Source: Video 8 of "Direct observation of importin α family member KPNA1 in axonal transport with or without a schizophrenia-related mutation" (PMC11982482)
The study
The authors image fluorescently tagged nuclear import factors (importins) in cultured mouse dorsal root ganglion (DRG) neurons, and compare their behaviour in axons with that of motor-complex proteins and organelle markers.

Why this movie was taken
It is part of the dual-colour live imaging of full-length KPNA1 together with dynein/dynactin components. One stretch of axon from an uninjured DRG neuron is shown in two stacked grayscale panels, recorded in two channels. Top: EGFP-p150glued, a tagged subunit of dynactin, the partner complex of the motor dynein. Bottom: mCherry-KPNA1, a tagged importin α. Both are expressed from transfected plasmids. Confocal imaging, 60x objective, 37 °C; the methods give about three frames per second. The printed clock (min:sec) runs from 00:00 to 00:59. Scale bar 10 µm. Which end of the axon faces the cell body is not stated for this movie.

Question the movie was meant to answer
How do the p150glued and KPNA1 signals behave along the axon over a minute, and to what extent, if any, do they move together?

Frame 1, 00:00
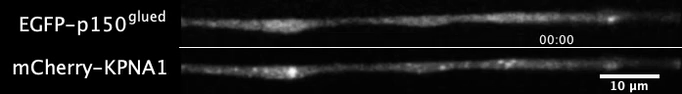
An axon of a sensory (DRG) neuron carries proteins and organelles along microtubules whose plus ends mostly point away from the cell body. Dynein, working with its partner dynactin, hauls cargo back toward the soma, while kinesins drive outward transport. p150glued is the dynactin subunit that binds both dynein and microtubules. KPNA1, an importin α, normally recognises nuclear localisation signals and carries proteins into the nucleus. In other work, importins in injured axons join dynein to return signals to the nucleus (PMC2718615). This uninjured axon tests whether KPNA1 and dynactin travel together; shared movement would be stronger evidence than overlap.

At the start, both proteins occupy the whole stretch, and both signals rise in the same swellings, probably because thicker axon holds more cytoplasm, so this overlap says little about binding. p150glued is mostly diffuse or finely grained, as expected if much of the expressed protein is soluble or spread along microtubules. Two spots stand out of it: a compact one near the far end from the brightest KPNA1 swelling, with a weaker KPNA1 spot at the same place, and a broader one at the near margin of the third swelling, with no equal KPNA1 spot. KPNA1 is more punctate: its brightest cluster sits in the first swelling without an equally distinct p150glued spot. Thus the two distributions overlap but differ in detail. One frame cannot show which puncta move, and the direction of the soma is unknown.

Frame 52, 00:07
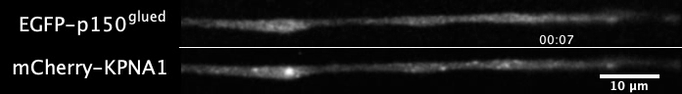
Both proteins have a mobile fraction, and the two clearest runs go opposite ways. From about 00:03 a compact KPNA1 punctum leaves the near side of the third swelling and travels roughly 4.5 µm toward the bright cluster by 00:07, at 1.2–1.3 µm/s. Such a fast, straight path fits motor-driven cargo rather than diffusion. Meanwhile a p150glued spot at the near margin of the third swelling runs about 7–8 µm away from the cluster, at roughly 1 µm/s. Because axonal microtubules mostly share one polarity, opposite motors probably drive the two; dynactin is known to travel outward as well as retrograde in other neurons (PMC10896695). Neither particle carries a matching spot of the other protein.

Most other KPNA1 puncta stay put. The brightest cluster shifts by only about half a micrometre, and its small neighbour on the side away from the middle swelling and the clear punctum in the middle swelling hardly move, so these are probably tethered or paused pools, or overexpression aggregates. p150glued, averaged over these seconds, is slightly raised at the cluster's neighbour, which hints that some dynactin sits on that structure.

The compact p150glued spot near the far end keeps its place but loses about half its contrast while KPNA1 there fades less, perhaps through dispersal or a change of focus.

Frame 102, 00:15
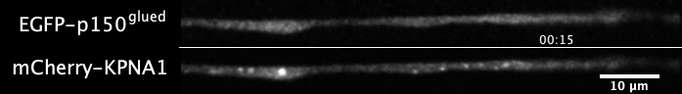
KPNA1 structures in the first swelling begin to move, all away from the middle swelling. The brightest cluster holds still until about 00:11, slides roughly 1.3 µm by 00:15, then stops. Beside it, a small punctum approaches the cluster's neighbour from the cluster side and joins it by about 00:11; from 00:12–00:13 a punctum leaves the neighbour on its other side and covers about 1.7 µm by 00:15, near 0.6 µm/s. The newcomer may have passed the neighbour, or part of the neighbour may have split off. Puncta in the middle swelling keep their places, so the whole axon is not sliding lengthwise. Brief motor engagement fits, though local sliding of the cytoskeleton could move several structures at once. With the soma direction unknown, dynein and kinesin both remain possible.

p150glued gives a first, faint sign of shared movement: a compact spot appears on the neighbour at 00:12 and shifts a little under 1 µm with the departing punctum during the next second or so, before blending into the diffuse pool. The bright cluster slides without such a spot, which argues against KPNA1 signal leaking into the p150glued channel, although an autofluorescent organelle could appear in both.

The KPNA1 punctum that ran out of the third swelling drifts back about 1.5 µm by 00:10 and then pauses. Near the far end, the compact p150glued spot and the KPNA1 spot beneath it blur together, so defocus is at least as likely as dispersal.

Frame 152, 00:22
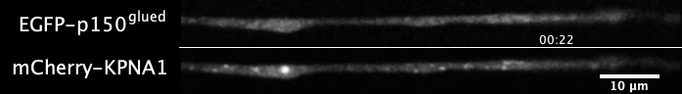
Two KPNA1 puncta complete directed runs while the larger pools remain nearly stationary. The punctum that left the cluster's neighbour moves another 3.4 µm away from it by 00:21, at about 0.6 µm/s, and stops near an outer, stationary punctum; its whole journey is about 5 µm. The punctum paused between the middle and third swellings sets off at about 00:16 and returns some 4 µm into the third swelling by 00:20, near 1 µm/s, the reverse of its earlier run. Both paths can be followed continuously, so motor transport is much more likely than chance reappearance. A single cargo that runs, pauses and reverses probably carries opposing motors; dynein–dynactin and kinesin on one vesicle are enough to give this behaviour in a purified system (PMC10662051).

The bright cluster creeps about 0.5 µm back toward the middle swelling and its neighbour by nearly 1 µm, slow enough for local rearrangement or weak motor activity.

p150glued treats the two runners differently. Averaged along the outward run in the first swelling, it is slightly higher at the KPNA1 punctum than just beside it, and higher still at the stationary neighbour, suggesting that these structures carry some dynactin. It shows no such excess on the punctum returning to the third swelling. The signal is too weak to follow in single frames, so co-movement is supported for one particle rather than established.

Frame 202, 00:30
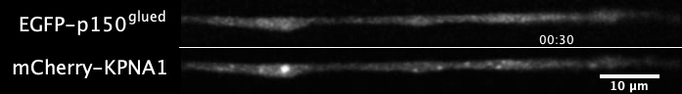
The KPNA1 punctum that ran outward through the first swelling now reverses: it comes back about 1.5 µm toward the cluster by 00:25, at roughly 0.4–0.5 µm/s, then pauses. A turn so soon after a directed run suggests opposing motors on one cargo, though it turned close to a stationary punctum, so an exchange of identity is possible. The bright cluster holds within about 0.2 µm, as do most puncta in the middle swelling and just beyond it. Its near neighbour creeps almost 1 µm toward it and dims after 00:25, perhaps leaving focus or losing protein; at 0.1–0.2 µm/s this is well below fast transport. The different timing of these two argues against one rigid shift of that axon segment.

p150glued remains mostly diffuse, but its average is slightly raised at the neighbour and at the reversing punctum, so a little dynactin appears to stay with them in both directions. That is no contradiction: cargo can keep its dynein–dynactin while kinesin is pulling.

p150glued also moves without KPNA1. Between about 00:25 and 00:30 a faint p150glued spot travels some 2.5 µm out of the near side of the third swelling, toward the cluster, at about 0.5 µm/s, with no KPNA1 punctum beside it. Dynactin therefore has other cargo or moves in its own complexes.

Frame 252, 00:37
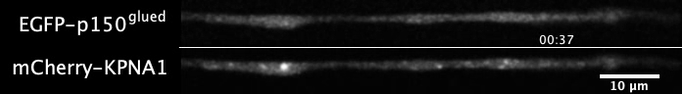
KPNA1 in the first and middle swellings remains in confined, mostly stationary pools. The bright cluster stays within about 0.3 µm of its position, the punctum that reversed earlier stays paused, and the clear punctum in the middle swelling hardly moves. Persistent tethering or an inactive motor state fits this better than free diffusion of small complexes, which would not keep a spot intact. The main displacement lies beyond the third swelling, where a dim, broad KPNA1 patch moves about 2 µm toward the cluster between 00:32 and 00:37, near 0.35 µm/s; weak motor pulling or local cytoskeletal sliding could do this.

The cluster's dim neighbour regains a compact signal by 00:32 after shifting about 0.4 µm toward the cluster, then becomes fainter and elongated by 00:36. Its recovery makes permanent protein loss a poorer explanation for the earlier dimming; movement in and out of focus within the swelling is more likely, though another particle could have replaced it. Puncta in the third swelling change their arrangement over about a micrometre, too closely packed to assign tracks.

p150glued remains diffuse to the eye, yet its average over these seconds is slightly higher at the neighbour and at the paused punctum than beside them. A small dynactin pool on stationary KPNA1 structures would suit cargo that keeps motors while tethered or stalled.

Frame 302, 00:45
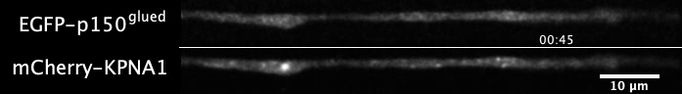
KPNA1 remains largely held in place, and no punctum makes a clear long run in these eight seconds. The bright cluster stays within about 0.3 µm, and the paused punctum on its far side and the clear one in the middle swelling keep their positions, although the latter fades by 00:44. Because it dims without travelling, a slight focus change or local loss of protein is more likely than departure by motor. The dim patch beyond the third swelling, which had been moving toward the cluster, slows, covering less than 1 µm.

The main change is in the third swelling, where a KPNA1 spot shifts about 1.2 µm toward the bright cluster between 00:40 and 00:44 and then stands out at the axon's edge, persisting at 00:45. Its position changes gradually, so a short displacement is more likely than a neighbour entering focus, although the puncta are crowded.

p150glued in that swelling only reshuffles its fine grain and shows no excess at this spot. It remains slightly raised at the cluster's neighbour. Dynactin thus seems to be present on some KPNA1 structures and not on others, over and above the shared enrichment in swellings that any cytoplasmic protein would show.

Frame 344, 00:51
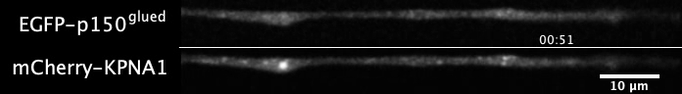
KPNA1 transport resumes in the first swelling. From about 00:48 a faint punctum leaves the cluster's neighbour and runs at least 2 µm away from the cluster at roughly 1.5 µm/s, reaching the paused punctum by 00:50. That speed fits a motor. The paused punctum has itself begun to move the other way, about 1.3 µm toward the cluster by 00:51. Opposite movements within the same few micrometres rule out simple drift and suggest that opposing motors are active there.

The larger structures only creep: the bright cluster slips about 0.4 µm away from the middle swelling and its neighbour a similar distance toward it, so the gap between them narrows from roughly 3.6 to 3 µm. At under 0.1 µm/s this looks like tethered structures jostled within crowded axoplasm, or weakly pulled by motors.

In the third swelling, the KPNA1 spot at the axon's edge persists to about 00:49, then blurs, while a close neighbour remains compact, so local rearrangement or a focus change is more likely there than export of the group.

p150glued shows no excess on the fast, faint punctum, whose brief run would reveal only a strong partner signal. It stays slightly raised at the cluster's neighbour.

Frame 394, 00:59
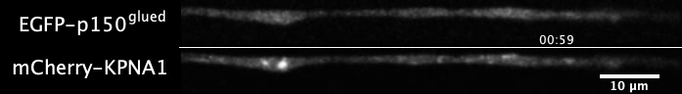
A KPNA1 punctum is delivered to the cluster's neighbour. The small punctum that had been paused further out continues toward the cluster, covering about 3.5 µm at 0.7–0.8 µm/s, sits beside the neighbour as a separate spot at 00:55, and joins it at about 00:56. The neighbour is then brighter and briefly elongated before rounding up by 00:57, so its gain comes mainly from this arrival, by fusion or by close apposition too fine to resolve. The approach is much faster than the creeping of the larger pools and fits motor transport.

The bright cluster and the neighbour themselves only wobble: their gap narrows from nearly 3 µm to about 2.5 µm by 00:54 and reopens to almost 3 µm by 00:57, as tethered structures would. The neighbour elongates again by 00:59. Elsewhere, the middle-swelling punctum stays put and third-swelling spots only reshuffle.

p150glued, averaged over the approach, is slightly higher at the arriving punctum than beside it, and it stays raised at the neighbour, so a little dynactin probably travels with this cargo. Between the middle and first swellings a faint p150glued spot also appears to move a few micrometres toward the first swelling after 00:55, without a KPNA1 punctum following the same path. Sharing of cargo is therefore partial: some KPNA1 structures have dynactin, and some dynactin moves without KPNA1.

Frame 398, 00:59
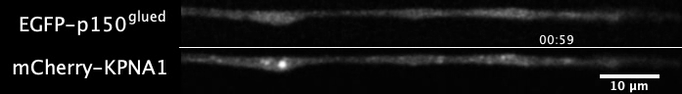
In the last fraction of a second KPNA1 and dynactin stay where they were. The bright KPNA1 cluster does not measurably move, and the punctum in the middle swelling also holds its place. The cluster's neighbour dims over these last few frames without travelling, still just under 3 µm away. This punctum has faded and recovered before, so a slight shift out of focus is more likely than loss of KPNA1 or departure on a motor, although the movie ends before any recovery could show.

p150glued only reshuffles its fine grain and forms no clear spot in these frames; its faint excess at the neighbour shows only when many frames are averaged. This is too short to test transport: a cargo moving at about 1 µm/s would cover well under a micrometre. Over the minute, most KPNA1 is confined, a few puncta run, pause and reverse, and at least one of them probably carries a little dynactin, while the brightest cluster and other runners show little or none.

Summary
In axons, dynein with its partner dynactin hauls cargo toward the cell body, while kinesins drive outward transport. Tagged p150glued, a dynactin subunit, and KPNA1, an importin α, fill this axon and are both richer in its swellings, probably because thicker axon holds more cytoplasm. KPNA1 also forms puncta. Most stay put: the brightest cluster, in the first swelling, holds until about 00:11, moves roughly 1.3 µm by 00:15, creeps back about 0.5 µm, then wobbles. A few travel at motor-like speeds. One leaves the third swelling at 00:03, covers about 4.5 µm toward the cluster at over 1 µm/s, pauses, and returns between 00:16 and 00:20. Another leaves the cluster's small neighbour at 00:12–00:13, runs about 5 µm away by 00:21, turns back, pauses for some twenty seconds, and rejoins the neighbour at about 00:56. p150glued is mostly diffuse, but a spot runs 7–8 µm away from the cluster in the first seven seconds, and fainter ones move later.

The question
The movie answers partly. Both proteins move, in both directions, and mostly not together: the early p150glued run has no KPNA1 partner, and the KPNA1 punctum that leaves and re-enters the third swelling has no detectable p150glued. There is faint evidence for sharing on some structures. Averaged over time, p150glued is slightly higher at the cluster's neighbour, at the punctum shuttling to and from it, and at the clear punctum in the middle swelling than just beside them; at 00:12 a compact p150glued spot moves briefly with the departing punctum. The bright cluster, which has the most KPNA1, has hardly any excess, so leakage between channels is an unlikely cause, though an autofluorescent organelle remains possible. Overlap in swellings is weak evidence, since any soluble protein would be enriched there. The unknown soma direction prevents calling any run retrograde.

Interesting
First, single KPNA1 puncta run, pause and reverse. Opposing motors on one organelle would explain this, as they do for purified vesicles (PMC10662051). In the study's control movies, unfused mCherry fills an axon smoothly without such puncta, and in the one axon treated with the dynein inhibitor ciliobrevin D the KPNA1 puncta hold still, which supports motor-driven movement but is a single example. Late-endosome and lysosome markers with kinesin or dynein inhibition in the same axon would test it. The runs are clear; the motors are inferred.

Second, a KPNA1 structure beside the cluster exchanges puncta: one joins it by 00:11, one leaves, and one rejoins at 00:56. It could be an organelle that fuses and divides, or a docking site where vesicles meet below the resolution. The bright cluster, persistent and poor in dynactin, may be of another kind, such as an aggregate. Super-resolution imaging and photobleaching of each would separate these. The meetings are clear, fusion is not.

Third, the compact p150glued spot near the far end fades over the first 15 seconds, and the KPNA1 spot beneath it blurs in the same period. Because both change together, one shared structure leaving focus is the simpler reading; dispersal of dynactin from a microtubule end is possible, since p150glued dims first. From about 00:15 the axon also swings sideways by up to about 1.5–2 µm, so tension on the axon or movement of the dish could shift structures too. Volumetric imaging with an EB3 plus-end marker would help.

